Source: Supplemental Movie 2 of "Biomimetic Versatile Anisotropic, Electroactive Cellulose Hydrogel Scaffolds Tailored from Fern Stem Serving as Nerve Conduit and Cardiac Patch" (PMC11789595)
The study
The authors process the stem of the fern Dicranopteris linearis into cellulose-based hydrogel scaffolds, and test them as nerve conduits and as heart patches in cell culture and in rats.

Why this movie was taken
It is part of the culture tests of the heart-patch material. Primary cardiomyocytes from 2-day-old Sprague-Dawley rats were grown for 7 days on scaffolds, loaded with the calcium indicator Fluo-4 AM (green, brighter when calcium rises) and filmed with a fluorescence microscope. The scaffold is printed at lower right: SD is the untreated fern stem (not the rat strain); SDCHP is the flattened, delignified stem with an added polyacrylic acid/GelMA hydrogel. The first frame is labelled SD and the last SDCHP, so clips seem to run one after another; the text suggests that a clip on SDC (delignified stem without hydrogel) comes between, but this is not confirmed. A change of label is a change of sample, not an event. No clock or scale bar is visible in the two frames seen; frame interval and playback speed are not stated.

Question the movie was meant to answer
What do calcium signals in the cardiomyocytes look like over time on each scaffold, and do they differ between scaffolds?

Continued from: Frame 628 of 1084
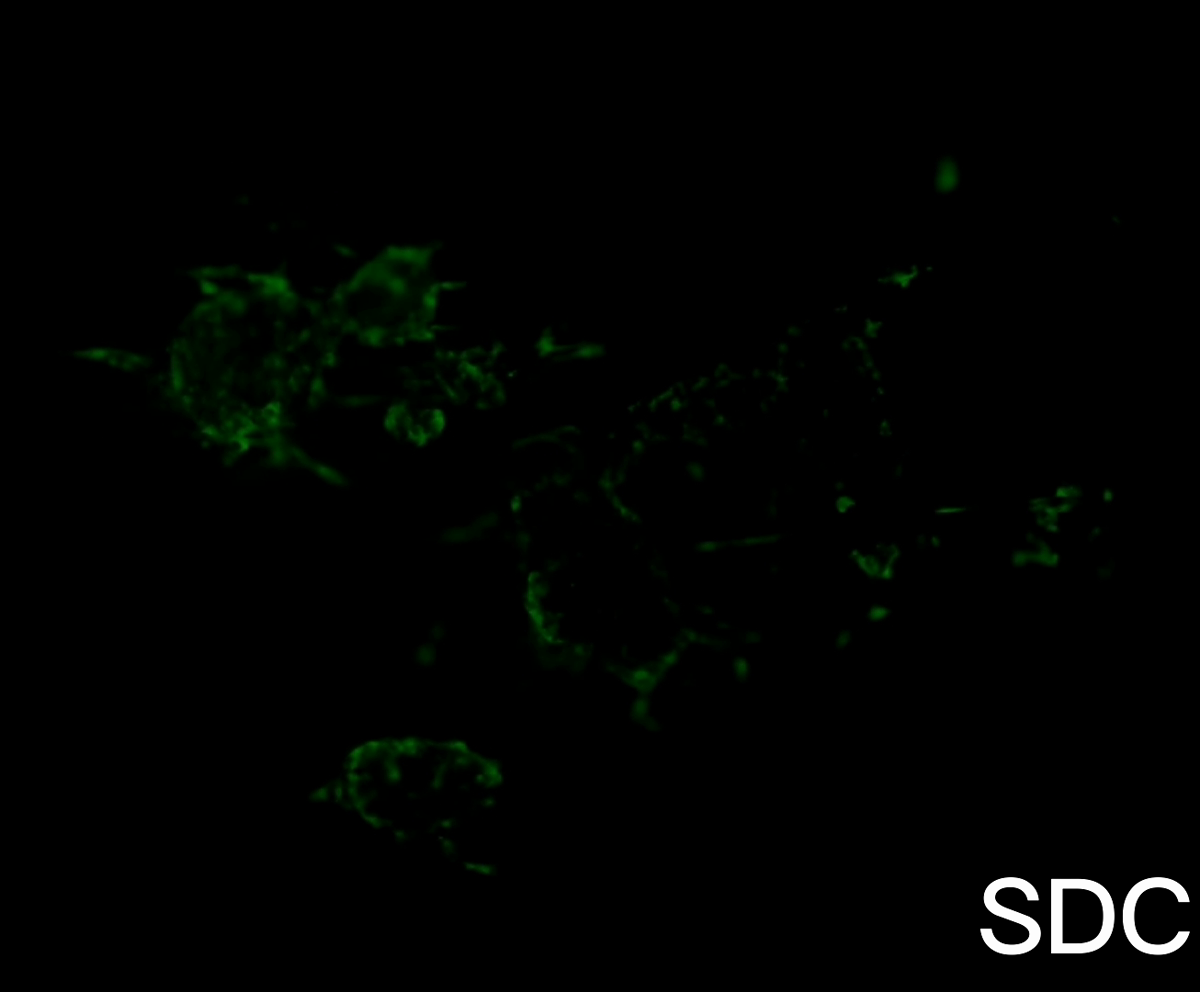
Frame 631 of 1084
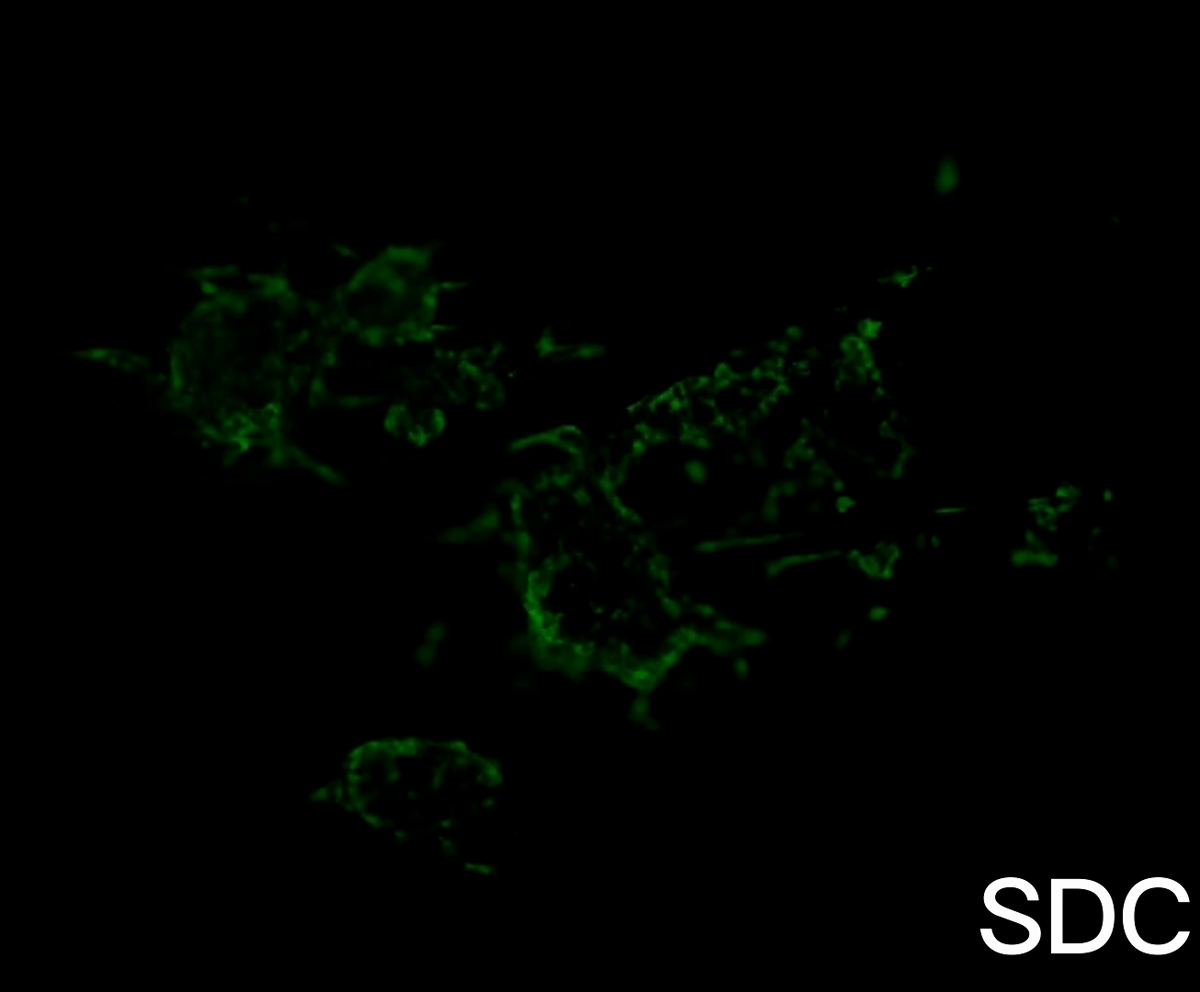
The central aggregate on SDC now fires its second transient, again just after the island. Within three frames Fluo-4 rises along its rim, through its interior cell clusters and in its spindle-shaped extensions, many of which were nearly dark at rest. So rapid a rise across the whole aggregate suggests an action potential spreading through gap junctions and triggering calcium release in each cell, rather than a slow cell-to-cell calcium wave. The step is too coarse to show where in the aggregate it began.

The repeated order, island then central aggregate, strengthens the case for conduction, although separate pacemakers with similar periods remain possible. A spindle-shaped cell on the island-facing side, unseen at rest, lights up with the aggregate, so apparent gaps can hold dim cells that might act as bridges.

The upper aggregate, still raised from its earlier transient, shows no new rise, and the lowest clump does not join. No contraction is clear.

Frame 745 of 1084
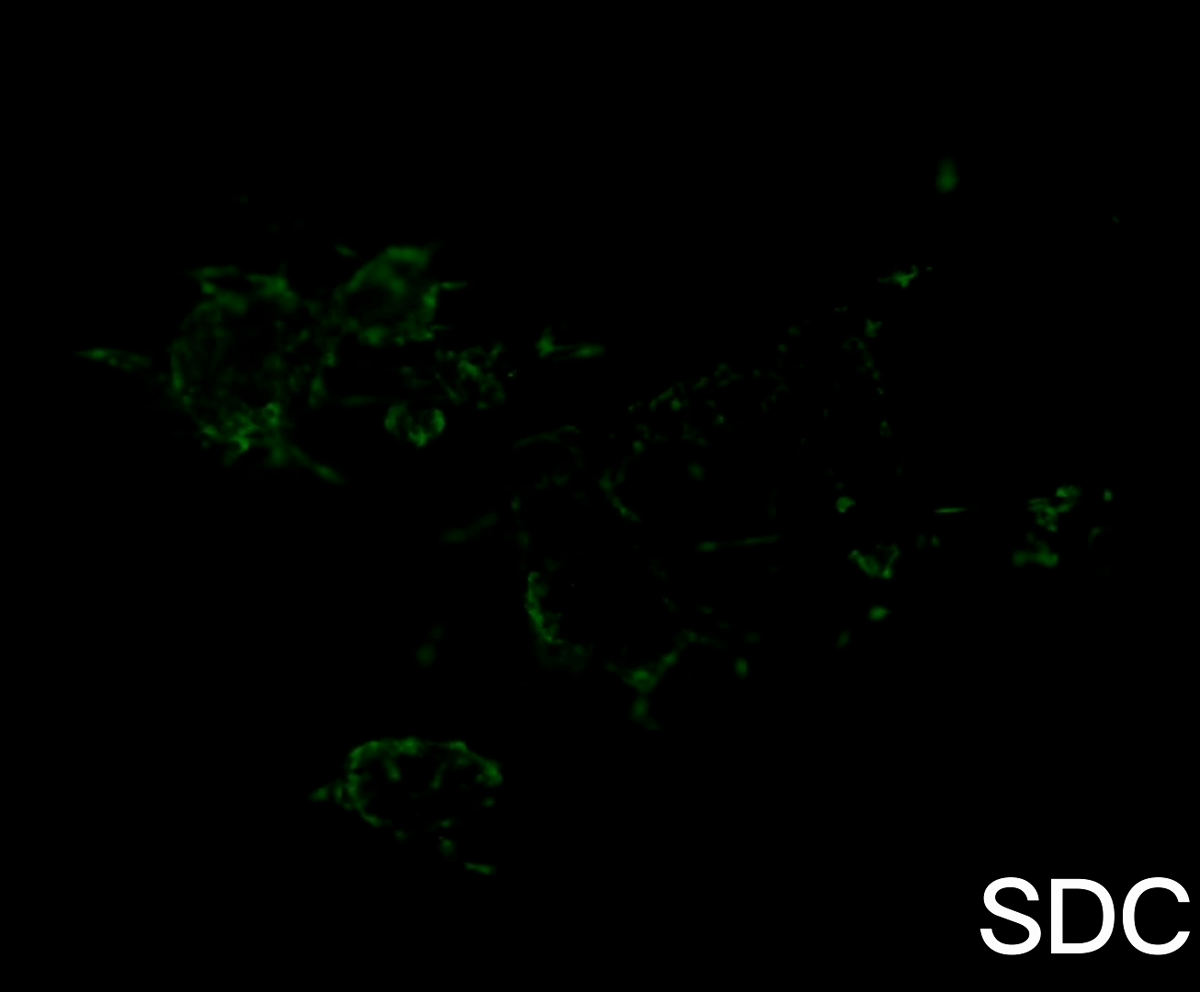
The central aggregate on SDC clears its calcium and rests, and then the isolated island starts a third transient. The aggregate's Fluo-4 signal is fading by frame 650 and near its resting level by 669. One spindle-shaped cell is already mostly dark at 650 while its neighbours remain lit, so clearance probably varies between cells. The island dims too, stays low, and brightens again from about 735, so its two intervals are roughly 120 and 110 frames. Such near-regularity fits a stable pacemaker, in the island or driving it. The central aggregate has not followed by 745, about 10 frames after the island's rise; the earlier delays were about 12 and 4 frames.

The upper aggregate shows no second transient. Its calcium only continues to drift down from its raised level and is still above where it started. This weakens the idea of one-to-one conduction from the central aggregate, although cells that have not recovered from a first transient may be hard to excite again.

One small cell at the central aggregate's lower edge brightens alone from about 711 to 733 while the aggregate rests, probably a lone, uncoupled transient. Cells in the lowest clump keep flickering singly, without a shared rise.

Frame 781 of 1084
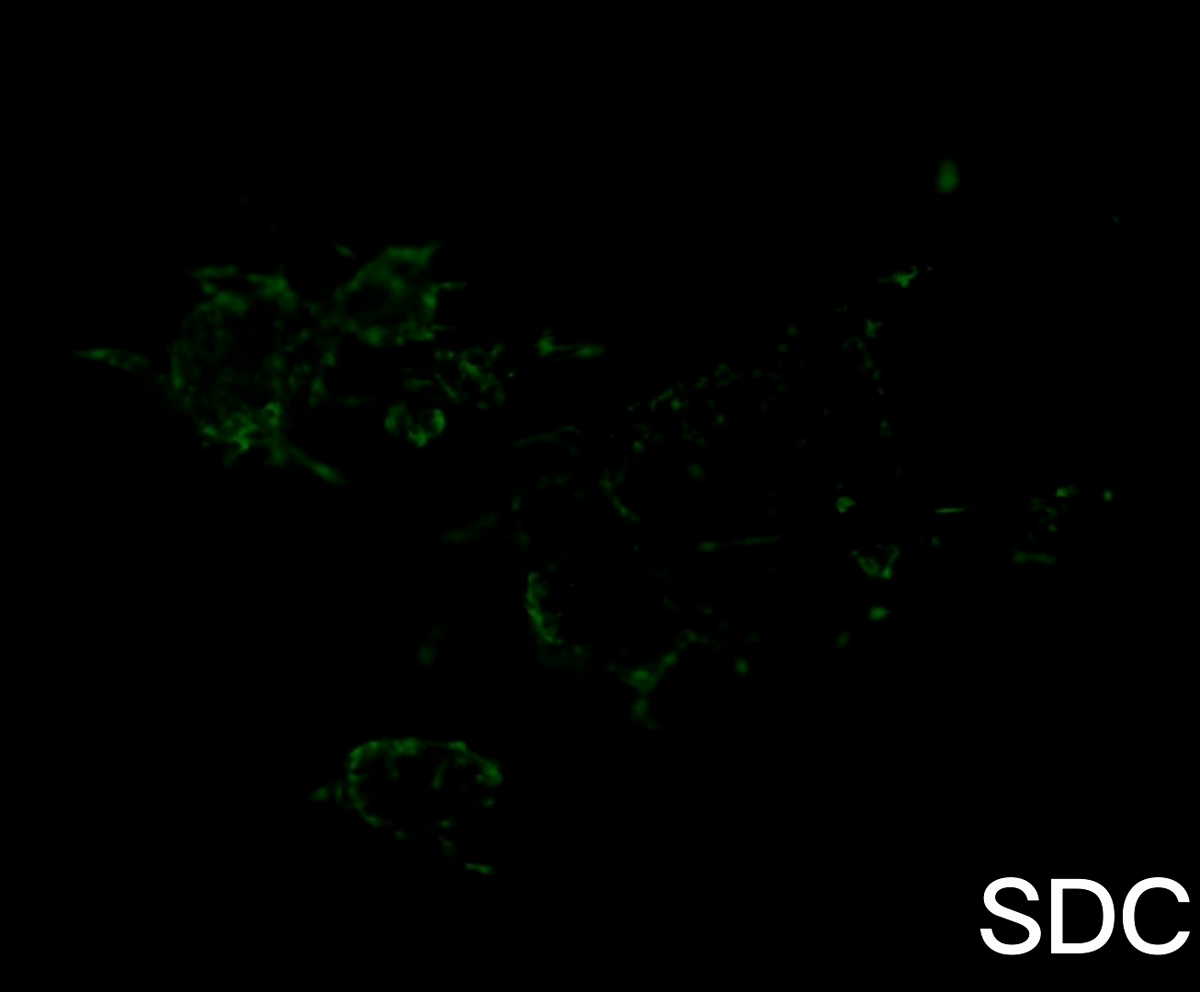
The isolated island on SDC completes its third calcium transient, but this time the central aggregate does not follow. The island is still bright at frame 751, has lost most of its Fluo-4 signal by 757 and then stays low, so its cells clear calcium together. The images are held for uneven times here, so this fall cannot be compared with the aggregate's earlier one.

The central aggregate remains near its resting level throughout. Its last transient lasted long enough that a similar one should have been caught here. The fixed island-then-aggregate order I took as support for conduction is therefore not one-to-one: either the island's excitation fails on some cycles, or the two have separate pacemakers. A few small cells on the island-facing side dim along with the island, so its signal may reach that edge without exciting the rest. A small source driving a large, weakly coupled mass could fail this way; refractoriness seems less likely after so long a rest.

The upper aggregate shows no new rise and remains somewhat above its starting level. Some cells in the lowest clump change on their own, and no contraction is clear.

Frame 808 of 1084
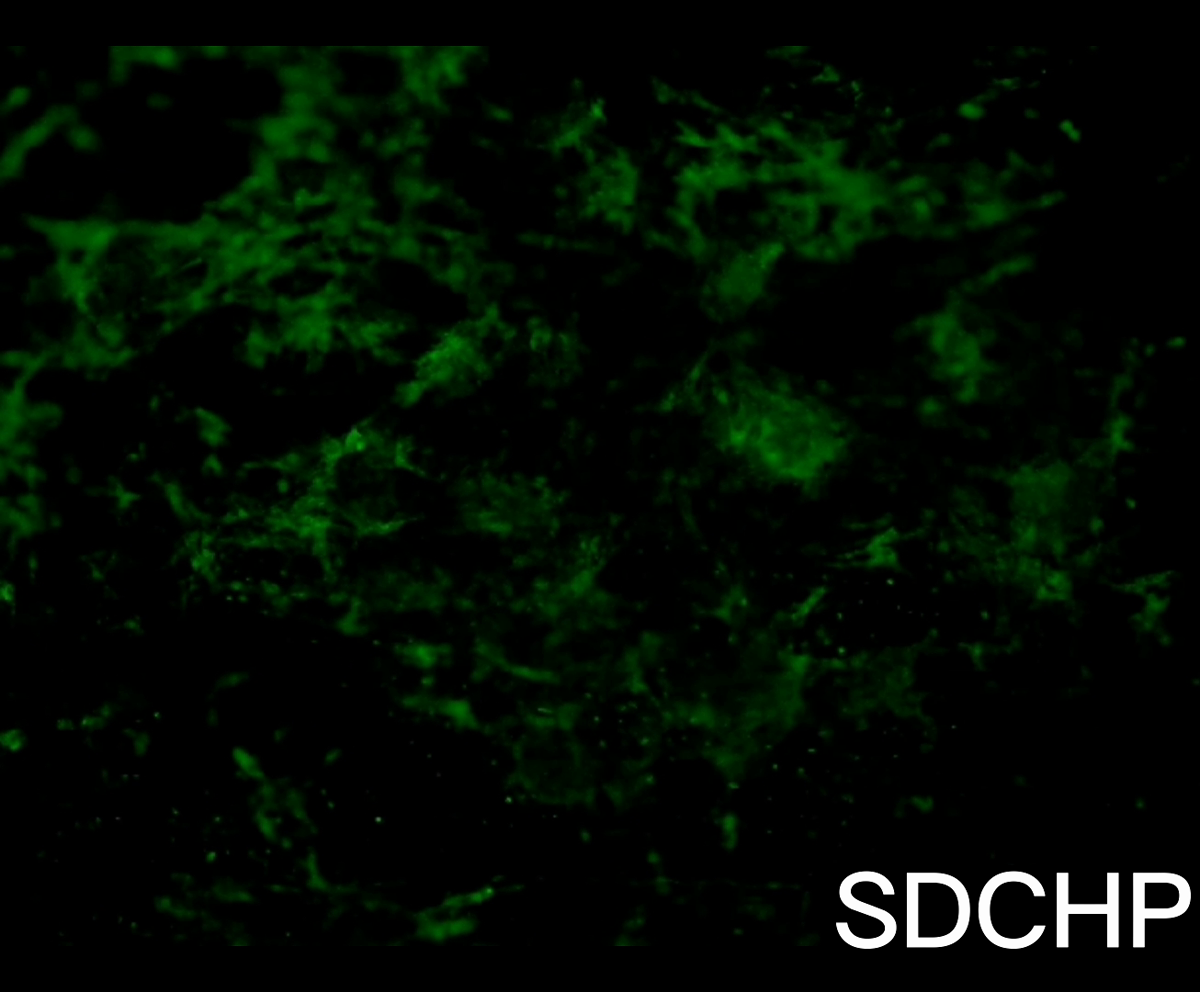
The sample is now SDCHP, where the cells form a wider, branching network instead of the separate clumps seen on SDC, and a local calcium rise begins just as this interval ends. Spindle-shaped cells and small aggregates join into long strands, though cell-poor gaps remain. GelMA's gelatin carries integrin-binding and protease-sensitive sites, known from other work, so the hydrogel probably improves attachment and spreading; a denser seeding could look similar. The blur in the upper network suggests that the cells occupy several depths.

Until about 803 the network as a whole holds its Fluo-4 level, apart from single cells that brighten or dim alone. From 805 the cells flanking the large aggregate, on the side away from the upper network, rise clearly, with a fainter rise in the strip of cells below, while the large aggregate and upper network barely change. This is probably the start of a transient at a leading site; a purely local event is still possible. More contacts should offer more routes for gap-junction conduction, but connection is not yet shown to mean coupling. The brighter network does not prove higher calcium, because more cells and dye would also raise it.

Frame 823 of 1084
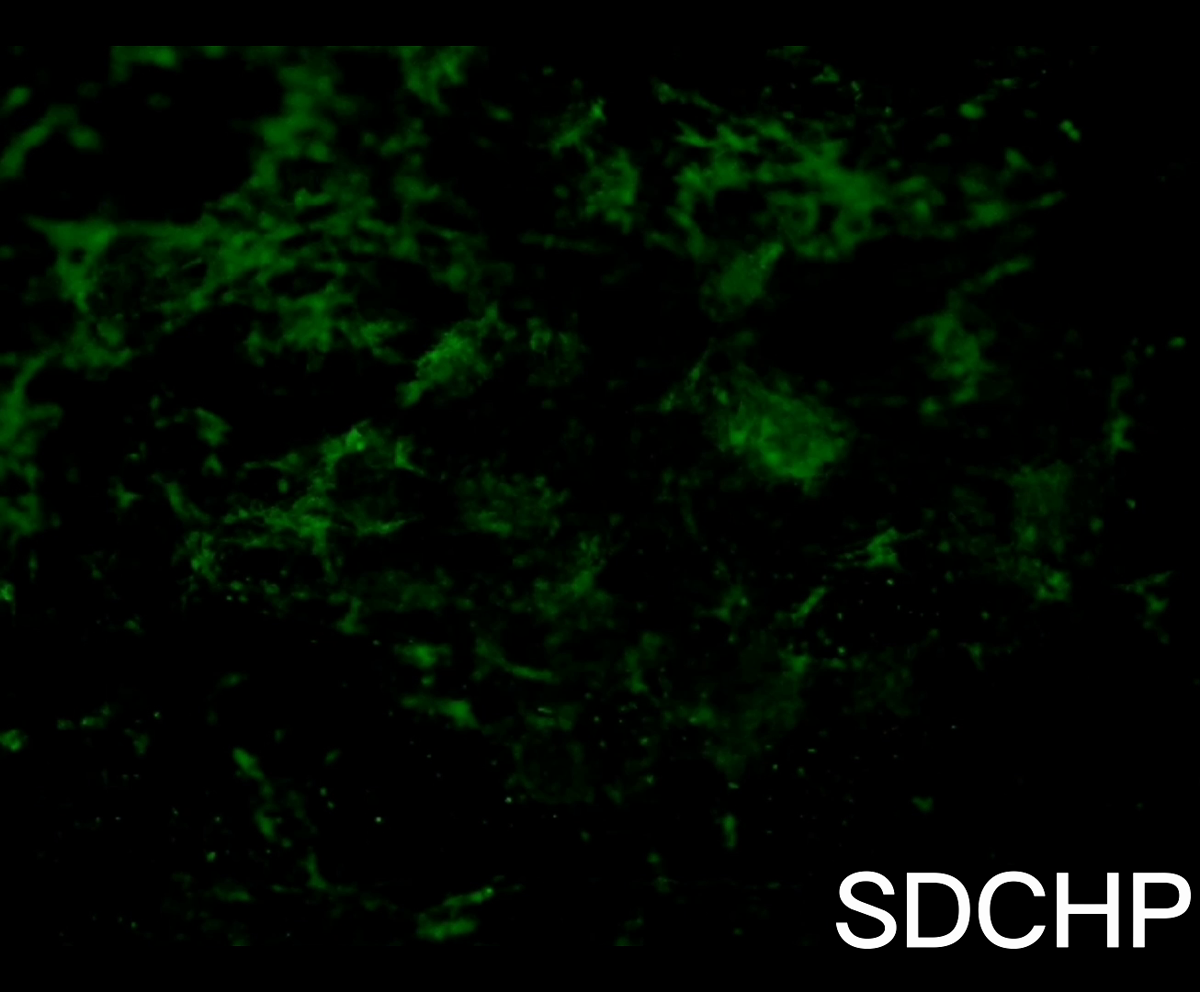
The SDCHP culture fires a calcium transient that recruits most of the field, the first near culture-wide event in the movie. The flank group that was already rising leads: by 811 Fluo-4 is high there, in the large aggregate, surrounding strands and many cells that were almost invisible at rest. So many apparent gaps contain dim, resting cells, although some areas stay dark.

The likely cause is an action potential passing through gap junctions across this dense network, triggering L-type entry and sarcoplasmic reticulum release in each cell. The blurred upper network farthest from the large aggregate has only begun to brighten at 811 and is at its highest at 815, when cells around the aggregate are already dimming. That lag argues against a lamp change and fits conduction from the flank toward that side, though a separate pacemaker there is possible. Each image is held for several frames, so the speed cannot be read.

Calcium clears stepwise to near rest by 823, probably through SERCA and sodium-calcium exchange. No contraction is clear, and one transient does not establish a rhythm.

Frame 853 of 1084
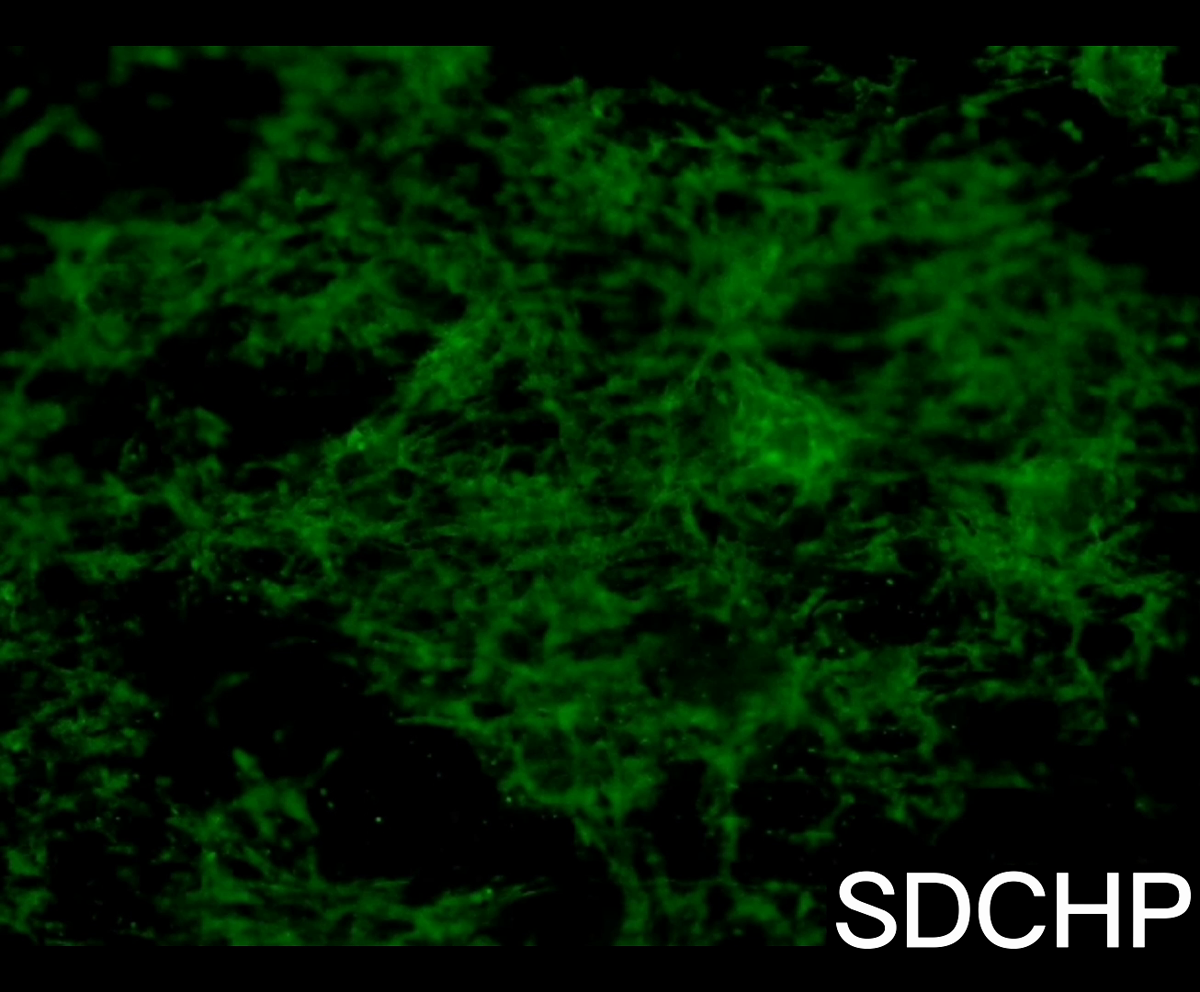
The SDCHP culture rests, then fires a second transient across most of the field, and this time part of its spread is visible. Fluo-4 stays near resting level through 845, apart from scattered single cells. At 848 the small aggregate and strands flanking the large aggregate, and the band of cells below it, are already rising; the near side of the large aggregate is only starting and the blurred upper network is still at rest. By 853 the large aggregate is fully lit, along with many cells that were dark before, and the upper network is still filling in.

This is the same flank that led the first transient. The order supports an action potential conducted through gap junctions from that side, though its source may lie outside the field and two early sites are possible. It also agrees with the late upper network in the first transient. The large aggregate is therefore probably a follower rather than the pacemaker.

The two rises are about 40 frames apart, against about 120 for the SDC island, but the clips may play at different speeds, and one interval does not establish a rhythm. Clearance has yet to be seen, and no contraction is clear.

